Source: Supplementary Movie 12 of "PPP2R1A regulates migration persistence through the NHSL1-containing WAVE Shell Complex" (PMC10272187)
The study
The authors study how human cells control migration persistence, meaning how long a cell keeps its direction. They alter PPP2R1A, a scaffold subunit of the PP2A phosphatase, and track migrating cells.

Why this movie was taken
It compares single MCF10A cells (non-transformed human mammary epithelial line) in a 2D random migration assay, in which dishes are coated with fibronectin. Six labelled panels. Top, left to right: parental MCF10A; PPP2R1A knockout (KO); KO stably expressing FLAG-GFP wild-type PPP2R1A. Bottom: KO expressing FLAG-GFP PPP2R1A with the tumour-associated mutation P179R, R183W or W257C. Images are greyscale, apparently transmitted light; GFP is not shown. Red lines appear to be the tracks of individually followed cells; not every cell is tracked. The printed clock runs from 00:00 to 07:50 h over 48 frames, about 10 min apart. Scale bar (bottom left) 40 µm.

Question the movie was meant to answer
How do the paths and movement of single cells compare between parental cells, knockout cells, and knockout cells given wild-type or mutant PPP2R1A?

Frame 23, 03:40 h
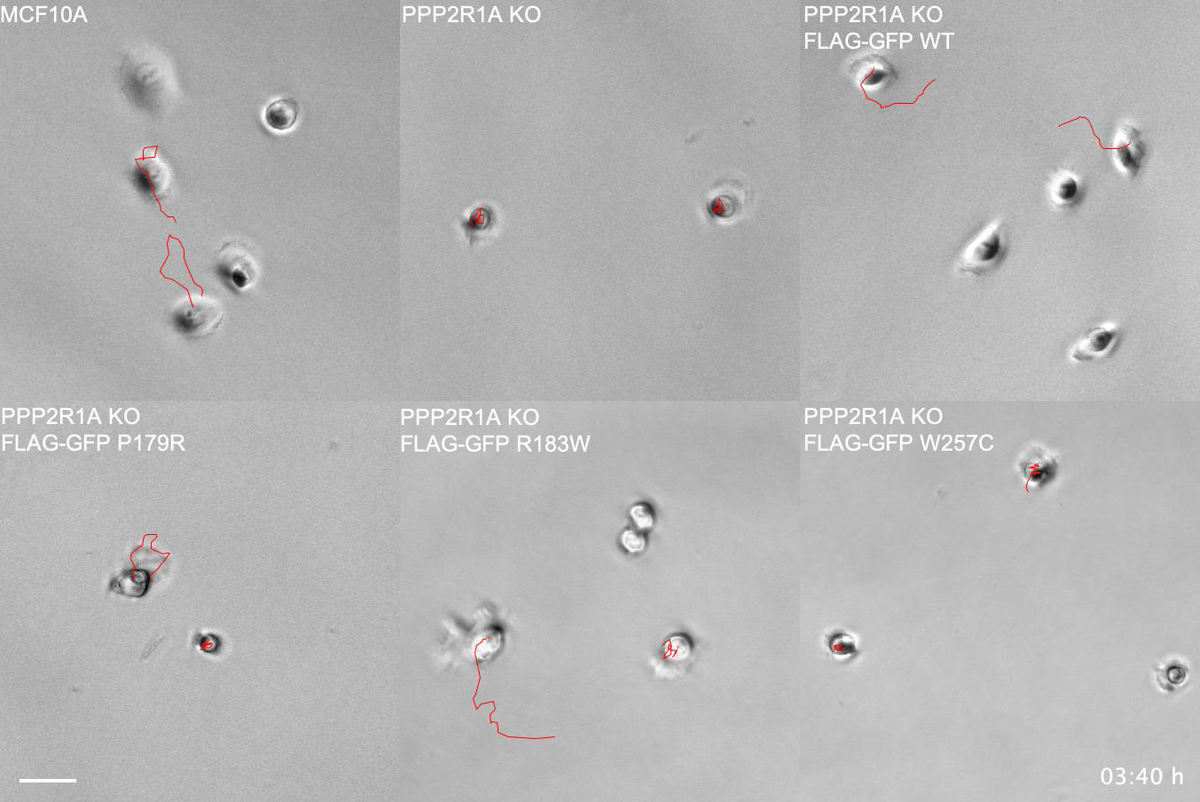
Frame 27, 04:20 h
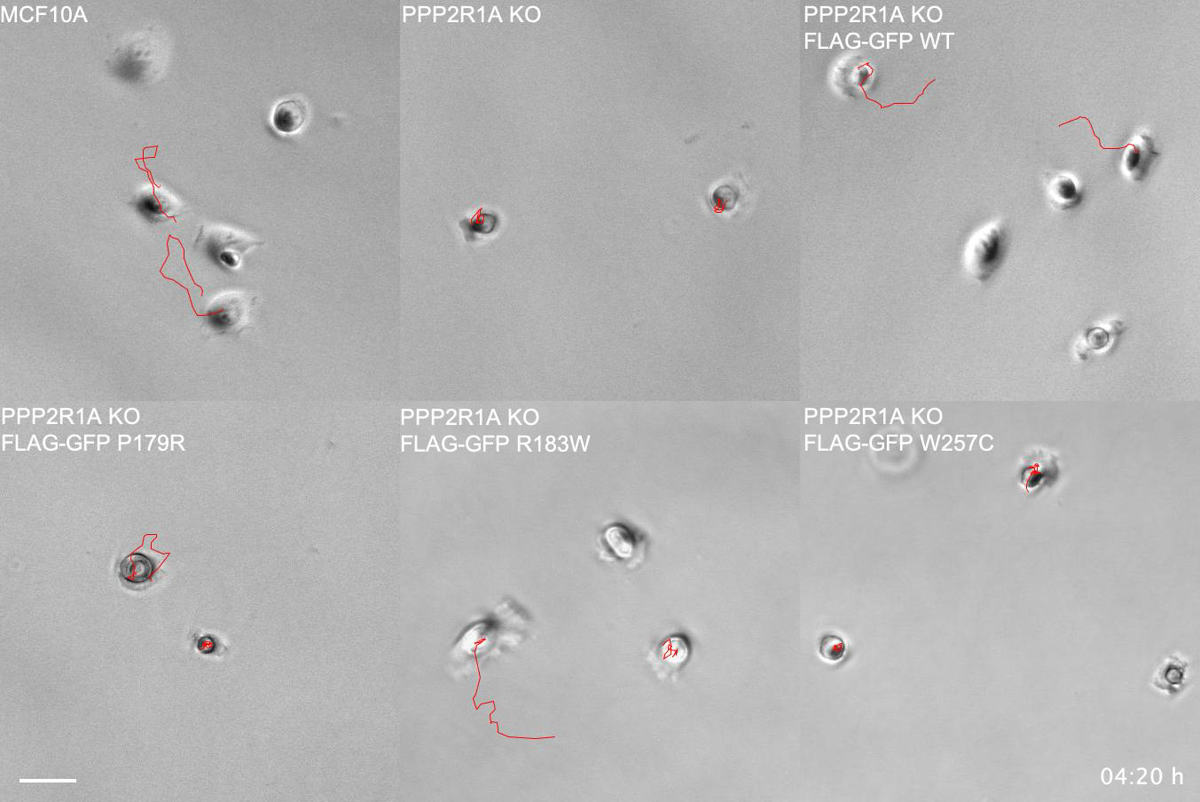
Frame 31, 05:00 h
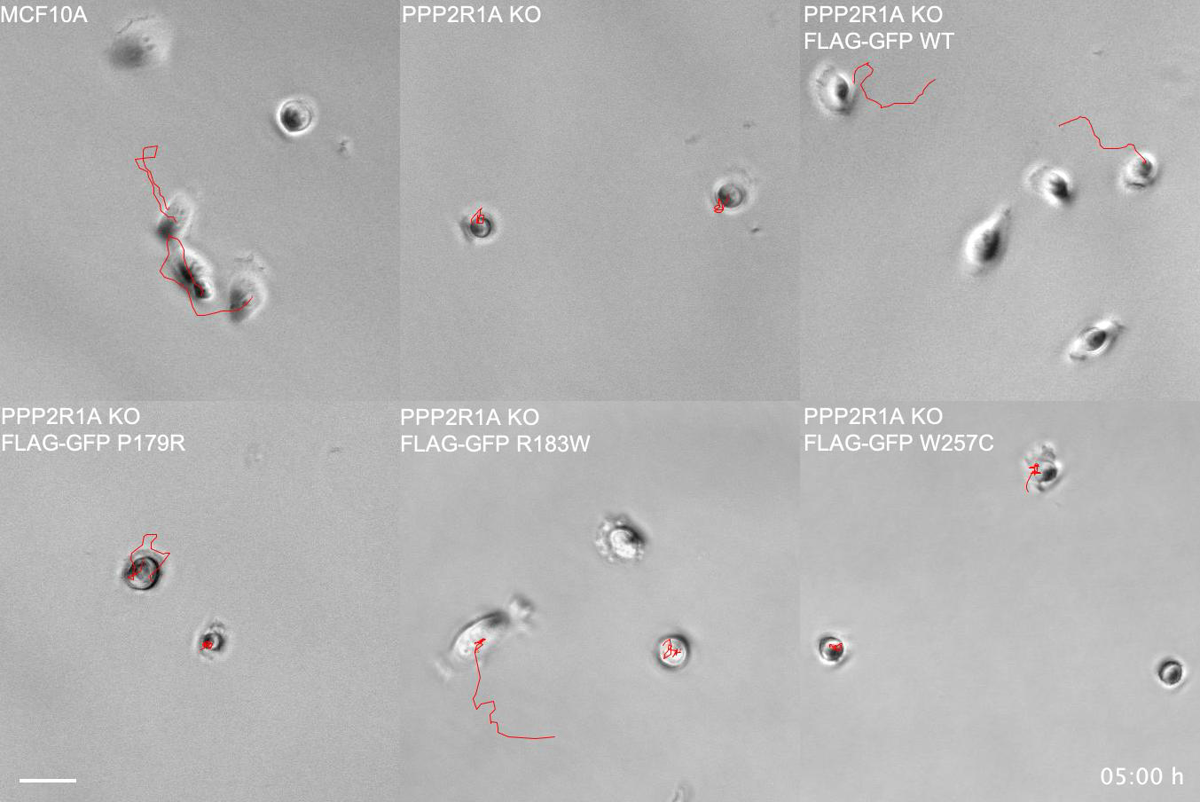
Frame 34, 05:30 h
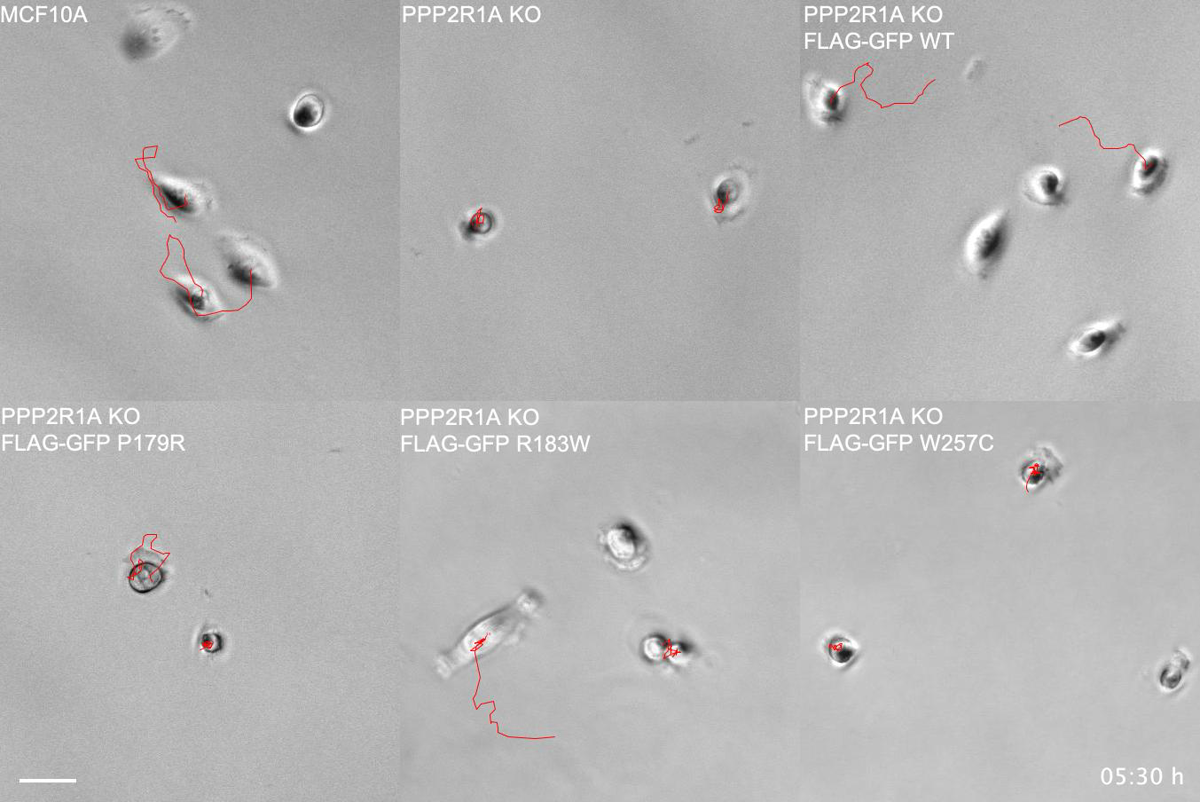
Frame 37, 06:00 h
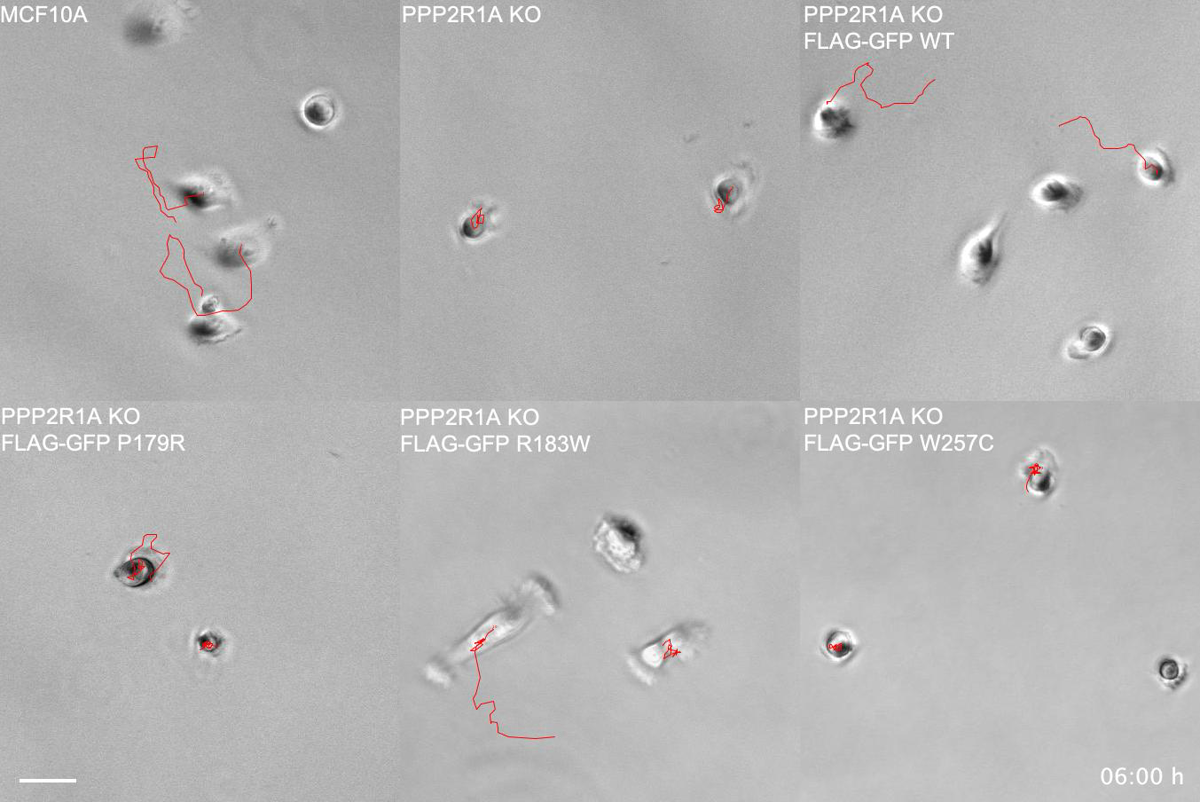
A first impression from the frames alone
Two of three R183W cells round up, appear as paired bodies, then return to one mass: possible late cytokinesis failure. Seen: the upper cell is a sphere at 03:30, two apposed bodies at 03:40-04:00, then one oval mass from 04:10. The middle cell is a sphere at about 05:00-05:10, two bodies at 05:20-05:40, then one elongated body from about 06:00. Neither pair moves apart, though both masses spread afterwards. Known: PP2A complexes help control mitotic exit and cytokinesis. Inference: the furrow forms but may regress, leaving binucleate cells. The same sequence in two cells of one small panel makes a chance overlap less comfortable as an explanation. The study concerns migration, so this may be an unreported second phenotype, and it could also bias migration if binucleate cells are tracked.

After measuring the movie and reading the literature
A dividing mutant cell seems to rejoin
In a film of breast cells carrying the cancer mutation R183W in a phosphatase scaffold protein, two cells rounded up and split in two, and one of them then seemed to become a single cell again for the remaining 3.5 hours, while the outcome of the other is unclear and the number of nuclei was never visible.

The two decisive tests cannot be run: no nucleus or membrane is labelled, and no complete division was found in knockout, wild-type-rescued, P179R or W257C cells in the frames viewed. What follows concerns two R183W cells only.

Both cells round into a sphere and appear as two touching bodies one 10-min frame later. The upper cell is two spheres at 03:40-04:00, a peanut at 04:10, and one oval outline from 04:20 to the end, 3.5 h. A count of bright bodies agrees in the main: one, then two or three without a neck, then one main body, though a narrow neck lingers at frames 27 and 29 and a small fragment appears at frame 43. The middle cell splits at 05:20 and spreads as one long outline, but its bright core stays divided to frame 39 and divides again in frames 43 and 45-47. The first reader counted the two cells as equal evidence; I count one of two as convincing.

A fair control is a division in the same line by the same method. Movie 3 supplies four that can be followed, two in FLAG-GFP cells and two in cells overexpressing GFP-PPP2R1A. All four begin in the same way, which supports reading the R183W spheres as mitotic. None stays merged: daughters can be told apart, generally with a waist or bridge. One pair looked like a single body for about one 5-min frame. Transient overlap is therefore real, but poorly explains 3.5 h with one outline. It remains the better account of the middle cell, since one control pair stayed in contact for over an hour.

I favour furrow regression for the upper cell (about 0.6), not for the middle one (about 0.35). Binucleation is inferred. A causal role for R183W is untested (about 0.15): the controls are PPP2R1A-proficient cells from another experiment, knockdown movies gave no usable division, and clone, knockout background and chance are all open.

The suggested migration bias is not supported: the upper cell is untracked, and the middle track appears to stop around the split, as one Movie 3 track does.

The paper does not report it in the passages, Fig. 9 or the files searched. The biology is of a known kind: PP2A-B' acts on centralspindlin, RhoA and the furrow, and mutations in these repeats impair regulatory-subunit binding. No paper on R183W cytokinesis failure turned up, in titles and abstracts only. The deciding test is counting nuclei in R183W, KO and KO+WT cells, and scoring divisions in the authors' 24-h recordings.

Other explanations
(1) Complete daughters pressed together or overlapping, not parting because these cells migrate poorly. For: the middle cell's internal split in frames 36-39, 43 and 45-47; low persistence of R183W is the paper's own result; one Movie 3 pair stayed in contact for over 80 min. Against: contacting Movie 3 daughters kept a visible waist or septum apart from one frame; the upper cell shows none for 3.5 h. About 0.35 upper, 0.6 middle.
(2) Two separate cells colliding. Against: one sphere becomes two in one interval and no other cell enters. Under 0.03.
(3) Blebbing or dying cell. Against: two similar bodies and respreading afterwards. Under 0.03.
(4) Regression real but due to the knockout line, a clone, imaging stress or chance. Cannot be excluded: 0 complete divisions were identified in the KO, KO+WT, P179R and W257C panels in the sheets viewed. A possible division in an siPPP2R1A cell is cut off at the last frame (Movie 1 frame 90).

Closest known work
Nearest opened: PMC5586252 (passages). PP2A-B' holoenzymes bind Plk1-phosphorylated Cyk4 and counter Ect2 binding, controlling RhoA activation and furrow progression; A, C and B'gamma1 subunits lie at the midbody in HeLa cells. Same: PP2A acting in cytokinesis of human cells. Differs: B' subunits, no R183W, and no furrow-regression film in the passages read. Left as new: one probable furrow regression in one R183W cell.
PMC10272187 (opened): cites that mutations in these HEAT repeats impair B-subunit binding; catalytic subunit binding is kept.
PMC6558005 (passages opened): review; P179/R183 hotspots lie in B-binding repeats, and C-subunit binding is reported reduced in endometrial cells, which differs from the source paper; no cytokinesis passage returned.
PMC6095835 (abstract only): MASTL loss causes cytokinesis failure; not PPP2R1A.
PMC12637489 (abstract only): PRR14L-PP2A-B56 and mitotic fidelity.
Checks returned no paper showing cytokinesis failure in PPP2R1A R183W cells; they cover open titles and abstracts only.

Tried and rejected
Texture-outline waist ratio: failed its positive control, rejected. Bright-core count: finds the known two-body frames in both cells, but threshold fragments limit it in spread cells; it was not applied to Movie 3 because contrast differs, so that comparison is by eye. Searched Movies 1, 2, 9 and 11 in sampled frames: no complete rounded-to-two sequence usable as a PPP2R1A-depleted comparison. The Movie 9 double-knockdown pair is two cells meeting and parting (frames 16-30), and the Movie 12 KO+WT pair is two cells joining (frames 44-48); neither is a division. No formal statistic: 1 of 2 against 0 of 4 is post hoc, from different movies and genetic backgrounds, and would not be significant.

